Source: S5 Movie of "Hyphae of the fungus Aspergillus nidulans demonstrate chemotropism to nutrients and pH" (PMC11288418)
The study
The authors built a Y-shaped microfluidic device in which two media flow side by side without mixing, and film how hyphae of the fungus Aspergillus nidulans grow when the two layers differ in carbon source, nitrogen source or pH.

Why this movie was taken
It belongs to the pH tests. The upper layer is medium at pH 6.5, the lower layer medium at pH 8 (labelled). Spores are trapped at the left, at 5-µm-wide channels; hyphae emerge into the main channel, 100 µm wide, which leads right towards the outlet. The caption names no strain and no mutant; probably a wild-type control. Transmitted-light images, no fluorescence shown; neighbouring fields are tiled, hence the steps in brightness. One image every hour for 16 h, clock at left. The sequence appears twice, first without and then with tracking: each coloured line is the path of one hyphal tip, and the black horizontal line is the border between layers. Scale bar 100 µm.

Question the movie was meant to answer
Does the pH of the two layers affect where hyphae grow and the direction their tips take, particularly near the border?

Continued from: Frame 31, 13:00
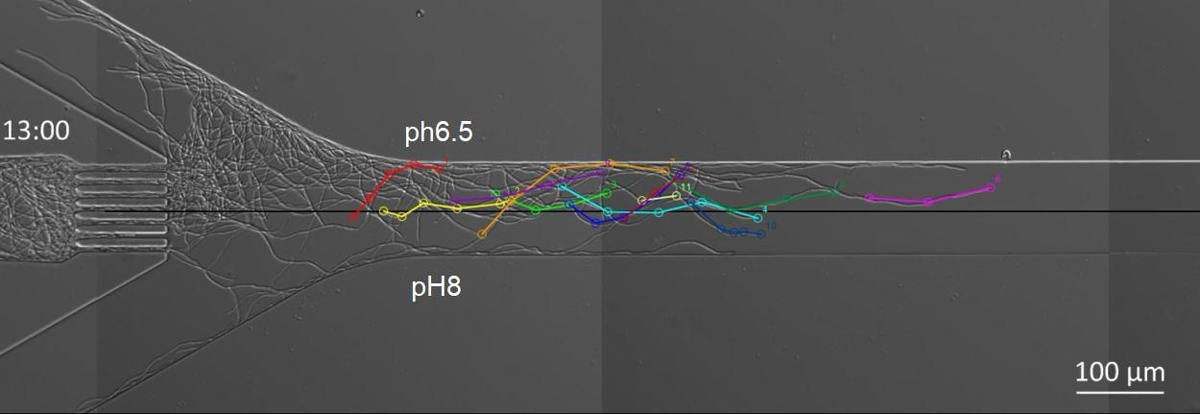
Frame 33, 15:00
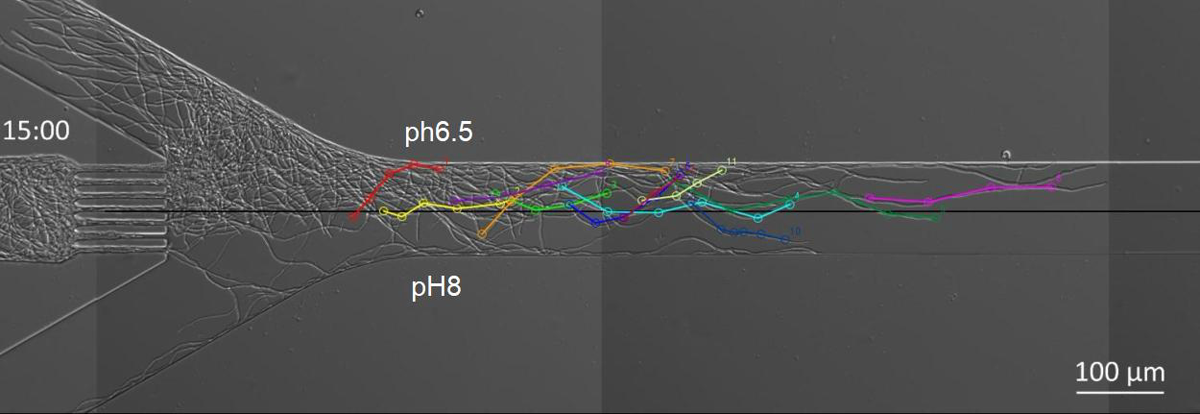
The hyphae keep wandering across the border in both directions, so single turns are weaker evidence for steering than I suggested. The tip that had entered pH 8 recrosses by 14:00, gaining about 70 µm and ending nearly 20 µm inside pH 6.5, and the newly tracked branch climbs almost to the pH 6.5 wall at roughly 30 µm per hour. But the branch I credited at 12:00 with turning away from the border comes back down at 55–70 µm per hour and ends about 8 µm inside pH 8, flattening as it enters. Its downturn begins where it meets the leader's trunk and at first follows it, so contact probably redirected this apex, while the vesicle supply centre may simply drift in others, with pH at most biasing it.

The deepest pH 8 tip recovers to nearly 30 µm per hour while moving farther from the border. Its slowing was therefore temporary, perhaps adaptation through PacC, and the pH 8 wall hypha still gains about 50.

The colony-wide contrast is clearer: new tips fan upstream and fill much of the visible pH 6.5 inlet, while the thin branch in the pH 8 inlet adds only 20–25 µm per hour.

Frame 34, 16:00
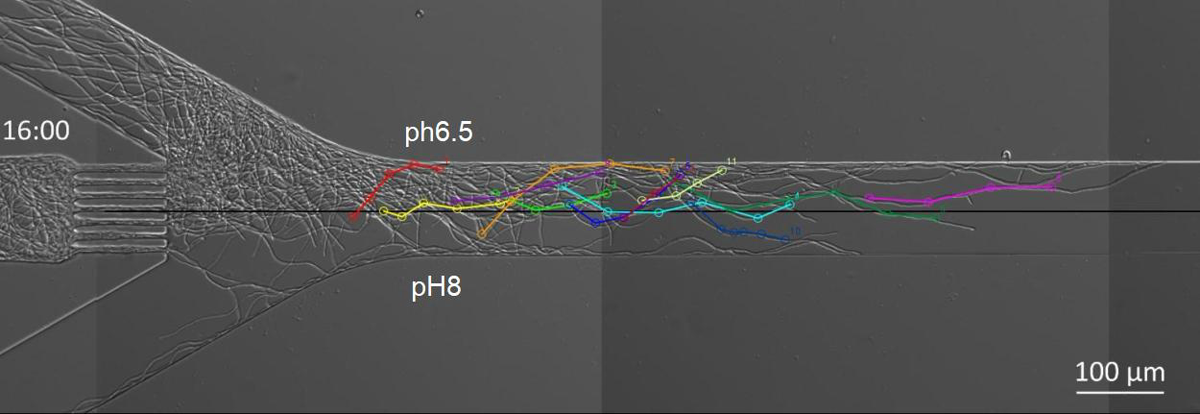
The colony ends with dense growth on the pH 6.5 side, while individual tips still choose either side of the border. The leader reaches the pH 6.5 wall and gains about 70 µm, but the branch that had entered pH 8 keeps descending, gaining roughly 45 µm and ending about 20 µm inside. Its flattening at 15:00 was therefore not the start of a turn back. The deepest pH 8 tip now does turn back, by about 25° toward the border, gaining some 35 µm where it crosses the bowed wall hypha, so contact may have turned it. No tracks are extended this hour, so where they stop does not mark growth arrest.

At the mat's lower edge, several tips push 20–25 µm further into pH 8 and a short branch seems to appear there, while neighbours barely move. Local crowding or nutrient depletion could explain that mixture better than pH alone. The pH 8 wall hypha again gains about 50 µm, so vesicle delivery and wall building work well there.

The movie thus supports a strong bias in where the network fills, probably through branching and imperfect tip redirection, by contact as well as perhaps by pH. Without same-pH or swapped-side controls, flow and device geometry cannot be excluded.

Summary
Aspergillus nidulans hyphae extend only at their apices, where vesicles deliver membrane and wall-building enzymes; subapical branches add new tips. At 0000 a few hyphae had left the narrow channels and entered both pH layers. The middle hypha steepened near the border by 01:00 and crossed into pH 6.5. A hypha that had followed the pH 8 wall crossed between 04:00 and 05:00, then ran along the pH 6.5 wall; another left the pH 8 wall after 10:00 and crossed by 12:00. From 08:00 to 13:00 several tips turned near the border without stopping, but several of these turns happened where hyphae touched. Others entered pH 8; one recrossed by 14:00, and another was still descending at 16:00, when the deepest turned back. Meanwhile branching built a mat that spread upstream and filled much of the visible pH 6.5 inlet by 15:00–16:00. The pH 8 inlet kept mainly wall hyphae and one thin branch. A downstream pH 8 wall hypha still extended about 50 µm per hour, so alkaline medium did not block polarised growth.

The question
Partly. The network's location is clearly biased: at 16:00 hyphae cover about 80% of the pH 6.5 half of the channel just past the junction and about half of the pH 8 half (59% and 21% at 12:00), and about 80% against 9% of the inlet areas compared. Direction is less clear. Turns toward pH 6.5 at 01:00 and 12:00 fit steering at the border, but contact between hyphae, the reversals at 13:00 and 15:00 and the tips inside pH 8 at 16:00 make it imperfect and hard to separate from wandering. The drawn border is the channel's midline; in a companion movie with dye the edge was about 10–20 µm wide and shifted by about 10 µm, as large as many of the dips seen here. Both runs show one colony, and tracked tips are few. In companion movies colonies fill the lower, nitrogen-free side, so the device does not force growth to the upper side, but without same-pH or swapped-layer controls flow, geometry and early branch position cannot be excluded here.

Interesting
1. Extension and network density separate: pH 8 wall hyphae grow fast, yet the pH 8 inlet and the downstream pH 8 half stay sparse. Alkaline medium may suppress branching more than extension. Moderately sure of the pattern, unsure of the cause. Count branches per hypha length in uniform pH 6.5 and pH 8, with wild type and pacC or pal mutants.

2. Leading tips speed up, from about 30–40 µm per hour at first to about 70 later. A longer hypha may supply its apex with more vesicles. Fairly sure of the rise, though different tips are compared. Track single tips with labelled vesicles, and cut the trunk by laser at different distances behind the tip.

3. The deepest tracked pH 8 tip slows to about 12 µm per hour, recovers to about 30 while moving farther from the border, then turns back. It may have adapted through PacC, but it is one tip, other pH 8 hyphae did not slow, and a PacC-dependent sodium pump gene peaks within about 30 minutes of a shift to alkaline pH (PMC7459330), faster than this recovery. Switch uniform medium to pH 8 and follow tip speed and PacC localisation, with and without pal genes.

